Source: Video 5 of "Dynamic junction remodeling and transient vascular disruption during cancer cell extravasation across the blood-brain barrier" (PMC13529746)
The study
The authors made a knock-in zebrafish line, Ki(cdh5-eGFP), in which EGFP is fused to endogenous VE-cadherin, an endothelial adherens junction protein. They inject human cancer cells into the circulation of living larvae and film them in brain blood vessels, to study how cancer cells interact with the blood-brain barrier.

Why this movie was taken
It is the brain metastasis assay with A549 lung cancer cells, one of three cancer cell types compared. About 200 TagBFP-labelled cells (shown magenta) were co-injected with Alexa 568-dextran (red, marks the vessel lumen) into the common cardinal vein of a 3 dpf larva. VE-cadherin-EGFP is green. Single merged panel, confocal z-stacks at 1 µm steps, one time point every 5 min; printed clock hh:mm, 00:00 to 05:30. Scale bar 20 µm.

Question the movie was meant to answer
How do the position and shape of the cancer cell, the VE-cadherin signal next to it, and the distribution of dextran behave over time?

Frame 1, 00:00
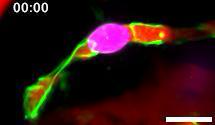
A single A549 lung cancer cell is lodged in a brain capillary of the zebrafish larva, plugging it. The vessel wall is a thin tube of endothelial cells, joined edge to edge by VE-cadherin, whose extracellular domains bind between neighbours and whose tail couples through catenins to actin. Together with tight junctions, these seams normally keep large plasma solutes such as dextran in the lumen while blood cells squeeze through. The experiment asks whether an arrested tumour cell stays put, deforms or crosses this wall, and whether the junctions and the seal change as it does.

The cell is a smooth oval about 18 by 13 µm, wider than the roughly 8 µm vessel beside it, so size-restricted trapping is the likely cause of arrest, though adhesion may contribute. VE-cadherin lines the borders on both sides, with a seam crossing the vessel just beyond one end of the cell and a junctional loop touching the other. Along the cell's flanks it is hard to see, perhaps masked by the intense TagBFP. Dextran fills the lumen on both sides, but the vessel narrows to closely spaced junction strands on one side, probably a poorly perfused, partly collapsed stretch. No dextran halo surrounds the cell, so there is no obvious leak yet.

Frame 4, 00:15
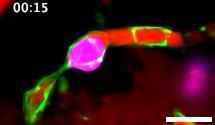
The tumour cell is not firmly anchored. It slides about 11 µm along the capillary toward the narrow stretch, mostly after 00:05, and stops at its mouth. The cell stays smooth and shortens to a rounder shape about 15 µm across, with no obvious protrusions, so blood pressure probably pushes it, although contractility-driven crawling is possible.

The VE-cadherin seam that lay at its leading end stays almost in place while the cell passes beneath it, crossing its middle and then lying toward its rear. By 00:15 continuous strands wrap the cell, suggesting the junctions stretch without breaking. The bulge beyond the lower strand is probably distended endothelium rather than exit.

Dextran fills the vacated lumen with sharp edges and no halo, so gross sealing persists. This stretch shows almost no VE-cadherin along its sides, so masking was probably not why the flanks looked bare earlier; it may be a seamless tube formed by one endothelial cell.

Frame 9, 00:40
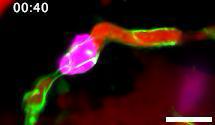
The tumour cell has switched from sliding to deforming. It stays round at the mouth of the narrow stretch until about 00:30, then within 10 minutes becomes a tapered body about 20 by 13 µm, its nose advancing roughly 4 µm into the constriction. Small irregular projections appear on its flank at 00:25, before the elongation, and leave a persistent lobe. This suggests actomyosin-driven blebbing or protrusion now adds to any push from blood pressure, though squeezing alone could also produce lobes.

VE-cadherin strands realign lengthwise along the cell, with a loop around the nose, and stay continuous, so the endothelial borders seem to be stretched and remodelled rather than opened. Parts of the cell lie outside the strands, but these mark cell borders, not the whole wall, so they may still be covered by endothelium.

Dextran follows behind the cell, where the vessel has become kinked, perhaps under traction. Its edge stays sharp, so there is no evident leak or extravasation.

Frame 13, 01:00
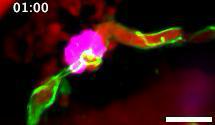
The tumour cell now appears to be leaving the vessel. At 00:45 its rear lobe bulges further past the VE-cadherin strands. By 00:50 a waist forms where they cross, and by 01:00 a rounded, ruffled body about 17 µm across lies to one side, with only a narrow nose still framed by junctions. This favours escape over squeezing along the capillary, probably by actomyosin pushing cytoplasm through a small gap.

The long strands shorten into a thick, bright loop, as if the stretched endothelium recoils and crowds its VE-cadherin as the cell moves out. The junctions are rearranged rather than lost, and the exit could be through a seam or through an endothelial cell.

The seal fails while the cell is still emerging. A trace of dextran beside it at 00:50 may be early leak or residual lumen; by 00:55 faint patches lie in the tissue on the emerging side, and by 01:00 they cover about ten times more area, outlining dark, cell-sized spaces. The lumen near the bend loses its dextran at 00:55 but has refilled by 01:00, fitting sudden outflow or a passing collapse. A thin endothelial cover, suggested earlier, now looks less likely.

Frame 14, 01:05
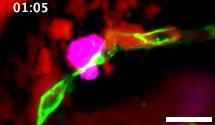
The tumour cell now lies almost entirely outside the junctional outline and straddles the vessel. Its main body, about 16 µm across, sits on one side of the VE-cadherin cord. The nose that was framed by junctions has rounded into an 8 µm lobe on the opposite side, probably still joined by a neck hidden at the cord, though it could be pinching off.

The junctional loop closes within five minutes into a straight, bright cord with a compact knot, and its dextran pocket disappears. That fits a small lumen collapsing as the cell vacates it, crowding VE-cadherin together. Faint specks between knot and vessel may be junction fragments, so local breakage is possible.

The leak continues: the non-plugged vessel segment beyond the cell now looks darker inside than the tissue beside it, while tissue dextran brightens into cell-sized patches, either pooled fluid or dextran entering cells. The kinked vessel straightens, probably as pressure or traction is released.

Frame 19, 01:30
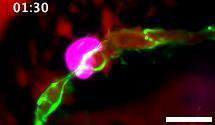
The tumour cell has stopped moving outward, while the endothelium beside it reopens. Its main body stays beside the vessel, and its ruffled edge becomes smooth by 01:20, suggesting that cortical activity has calmed. The small lobe persists across the junctional cord, so there is no clear sign of pinching off.

The compact VE-cadherin knot holds until 01:10, then opens by 01:15 into a loop about 6 µm wide that fills with dextran. Fine strands link it back toward the dextran-filled vessel, so the earlier lumen collapse was temporary; pressure and junction remodelling probably re-expanded it. From 01:20, TagBFP also appears inside the loop, either a portion of the cell still within the lumen or overlap in depth. Exit may therefore be incomplete.

The leak is a burst. Tissue dextran on the emerging side roughly halves by 01:10 and has lost about four fifths by 01:30, while the large dextran-filled structure at the field edge, probably a big vessel, loses only about 15%. Bleaching or general clearance alone cannot explain that, so inflow through the wall has probably dropped. A streak of dextran still joins the vessel near the cell, perhaps marking the leak site. The local lumen also dims by about 40% and nearly empties along one stretch at 01:20, so a weaker supply contributes.

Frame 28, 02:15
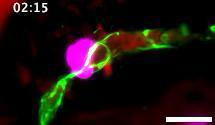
The endothelium is now rebuilding its junctions beside the tumour cell. The VE-cadherin loop, open and arc-like until about 01:50, becomes a complete ring by 02:00 and widens from about 6 to 8 µm, still holding dextran. The endothelial cells are probably re-forming a border around lumen next to the exit site, through renewed VE-cadherin adhesion, junctional actin and pressure.

TagBFP fades from inside the loop by about 01:45, weakening the idea that a sizeable part of the tumour cell remains there. The main body rounds up and shifts off the junctional cord, which now runs along its edge. The small lobe still lies across the cord, so the cell stays tethered or wrapped around the vessel.

No new dextran halo forms, but tissue dextran now falls about as fast as the dim dextran field that lay away from the vessel before the leak. This later decline mostly reports general clearance or bleaching and adds little to the case for resealing. Persistent dextran patches may be pooled fluid or uptake by cells.

The wall is changing farther off too: from about 01:45 rounded VE-cadherin bodies appear where the dextran-filled side fades out. Beyond the tumour cell, strands merge into one cord, suggesting the connecting lumen remains collapsed.

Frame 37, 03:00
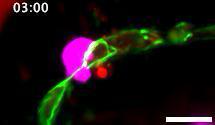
The vessel begins to pinch on the side that was full of dextran, while the tumour cell stays attached across it. By 02:30 a waist separates a small, rounded VE-cadherin-lined segment from the lumen leading to the cell, and it persists to 03:00. Falling flow past the obstruction probably lets the tube narrow: in zebrafish midbrain, vessel pruning begins with thinning and collapse, and slowing the heart increases collapse [PMC3419171]. A dip of the vessel in depth could add to the effect.

Beside the cell, the round VE-cadherin ring becomes angular by 02:30, and by 02:40 its far side is stretched into a point along the vessel, with strands joining longer seams on the flanks. This fits endothelial cells elongating and exchanging borders, probably through junctional actin tension. Any seamless tube there may have become multicellular, although tube rotation could also reveal seams. The main tumour body and smaller lobe remain on opposite sides of an intact, thin cord. A small TagBFP bump enters the loop by 02:50.

No new dextran halo forms, but the lumen keeps dimming, so sealing is only weakly tested. Compact dextran-rich bodies change position, one touching the main tumour body at 02:50. They may be macrophages or microglia that took up leaked dextran, though their identity is unmarked.

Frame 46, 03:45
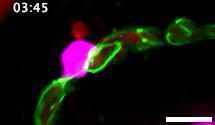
The tumour cell is drawing itself together on one side of the vessel. The lobe across the VE-cadherin cord shrinks steadily to a shallow cap about 2 µm deep, leaving no detached fragment. This suggests cytoplasm returns through the neck, probably by cortical contraction, and argues against pinching off, though rotation in depth could contribute. The TagBFP bump inside the loop disappears by 03:15, so little of the cell now seems to remain there.

The endothelium closes off the lumen beside the cell at both ends. The angular loop becomes a smooth, closed outline about 18 µm long by 03:45, still holding dextran. On the side that was full at the start, the waist thins until 03:30–03:45, leaving only faint VE-cadherin beside a round, junction-lined pocket about 12 µm across. Past the tumour cell the thin cord persists, although that segment's tapered end becomes blunter. The trapped lumen is probably poorly perfused.

No new dextran halo forms, but with so little dextran left in the lumen this says little about the seal. Dextran-rich bodies touch the tumour cell at about 03:15–03:25, move off, and return at 03:45, changing shape as they go. This strengthens the macrophage or microglia interpretation without showing engulfment.

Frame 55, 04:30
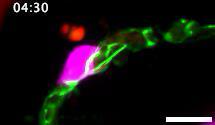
The tumour cell switches from rounding to spreading along the outside of the vessel. It holds its rounded shape until about 04:00, then its end toward the far segment draws out into a taper, making a smooth wedge roughly 22 by 11 µm. With the lobe across the VE-cadherin cord reduced to a rim about 1 µm thick, adhesion to the endothelium or its basement membrane probably guides this perivascular spreading. From about 04:15, TagBFP also overlaps the near part of the loop, so a small luminal portion remains possible.

The endothelium is still remodelling: the smooth loop narrows, gains internal strands and becomes a pointed wedge. The far segment slims from about 10 to 7 µm with tangled junctions. On the opposite side, the rounded junctional pocket stays cut off from the lumen beside the cell by a neck with little VE-cadherin. Dextran dims in the lumen on both sides, so this vessel is probably barely perfused, though bleaching may contribute.

No dextran halo returns, but a dim lumen makes this a weaker test of sealing. One dextran-rich body lets go of the tumour cell by 04:00 but then hovers 3–9 µm away, changing shape, which fits a surveying phagocyte rather than engulfment. A similar bright spot overlaps the loop at 04:05 only, too briefly to place it inside or outside.

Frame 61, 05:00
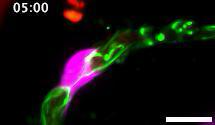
The tumour cell now extends onto both sides of the vessel instead of spreading along one. From about 04:40 the thin rim across the VE-cadherin cord widens, reaching about 3 µm by 05:00. From 04:55 a slender process extends from it about 8 µm along the far segment. Cytoplasm has probably flowed back across the cord and adhered to the vessel's outer surface, so the earlier retraction was temporary. The cell is probably wrapping the vessel, though it could lie across one face of it. Either would also explain the TagBFP overlapping the loop, making a luminal remnant less necessary.

The cord stays continuous across the cell. Beyond it, the endothelium turns tangled strands into a smooth, closed junctional end by 05:00, and the segment rewidens to about 11 µm, suggesting its calibre fluctuates. The near loop rounds into a dextran-containing pocket beside the cell.

At the constriction on the other side, VE-cadherin gathers into brighter rounded clusters by 04:55–05:00, one of them in the narrow gap itself. Smaller clusters were already there, so this is probably junction crowding as the neck collapses, though internalisation is possible. No dextran halo appears, though the lumen is dim. One dextran-rich body moves away, while another comes up to the far segment at 04:45 and is gone five minutes later.

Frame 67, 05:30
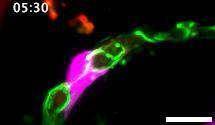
The tumour cell keeps redistributing around the vessel rather than leaving it. Its main body thins from about 9 to 7 µm while the flank across the VE-cadherin cord thickens from about 3 to 5 µm and the process along the far segment broadens at its base. Cytoplasm is probably flowing across the cord as the cell adheres to the vessel's outer surface, although rotation in depth could contribute.

The endothelium reorganises its junctions around it. At the constriction on the other side, some VE-cadherin clusters give way from about 05:15 to an oblique strand that by 05:30 bridges the gap toward the rounded pocket, where clusters remain. Junctional contact is therefore kept across the neck, but this looks like a collapsed cord rather than a reopened tube; in other zebrafish vessels, pruning can pass through such an unlumenised junctional cord [PMC4401649]. The far segment closes its junctional end into a ring around faint dextran, while the near loop rounds up and gains a cross-strand, fitting continued border exchange. The thin cord beside the tumour cell also persists, so the lumen next to it seems closed off at both ends.

No dextran halo returns, but the dim lumen tests the seal only weakly. The dextran-rich bodies move back toward the vessel without touching the tumour cell.

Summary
VE-cadherin seams join the endothelial cells of a brain capillary and help keep dextran in the lumen. The A549 cell plugged this tube at 00:00, slid about 11 µm by 00:15, then tapered into a constriction by 00:40, with small projections suggesting active contractility. Between 00:45 and 01:05 it bulged through a waist to lie mostly outside the junctional outline, probably extravasating. Dextran reached the tissue by 00:55, while the cell was still emerging, and peaked at 01:05. About four fifths of it had gone by 01:30, suggesting a brief leak that the wall then limited. The endothelium remodelled: junctions crowded into a knot at 01:05, reopened as a loop at 01:15, formed a complete ring by 02:00 and kept exchanging borders. From 02:30 the vessel also pinched on its dextran-filled side, leaving a separate junction-lined pocket by 03:45. The tumour cell drew in its lobe across the junctional cord by 03:45, spread along the vessel by 04:30 and extended onto both sides of it by 05:30. The adjacent lumen then seemed closed off at both ends.

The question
The movie answers partly. Position and shape are clear: the cell moves from a luminal plug (00:00) to mostly beside the vessel (01:00–01:05), rounds up (02:15), and ends elongated along it (05:30). VE-cadherin is rearranged rather than lost: strands stretch, crowd together, then form loops and rings (01:00, 02:15, 03:45), although small local breaks cannot be excluded. Dextran stays luminal at first, enters tissue at 00:55–01:05, then falls faster than in the large structure at the field edge until 01:30, which favours resealing. Later decline is weak evidence, because the dim background field fades similarly and the local lumen loses its dextran. In another movie of this study, showing a similar exit, the lumen stays bright for over four hours while leaked dextran clears, a better test than this dimming vessel. A merged projection cannot show whether the cell passed through a seam or through an endothelial cell, or whether exit was complete.

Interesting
First, the vessel appears to break into separate lumens: a waist forms by 02:30, isolates a rounded pocket by 03:45 and becomes a junctional strand by 05:30. This resembles pruning, in which zebrafish brain vessels thin and collapse, more often when the heart is slowed [PMC3419171]. Confidence is moderate, since depth is hidden; tracking blood cells and an endothelial membrane label would test whether the blockage or the exit causes it.

Second, compact dextran-rich bodies after the leak change shape and touch the tumour cell at 02:50, about 03:15–03:25 and 03:45–03:50, then leave. They may be macrophages or microglia that took up dextran and surveyed the cell. Confidence is moderate; an mpeg1 reporter and phagocyte depletion would test identity and effect.

Third, the tumour cell stays on the vessel, reversing its retraction to cover both sides of the cord (05:00–05:30). This could be early vessel co-option, with the cell compressing the lumen. Contact is clear, but true wrapping needs a view in depth and its purpose is unknown. Blocking tumour integrin β1 or L1CAM, with an endothelial membrane label and flow imaging, would test both.

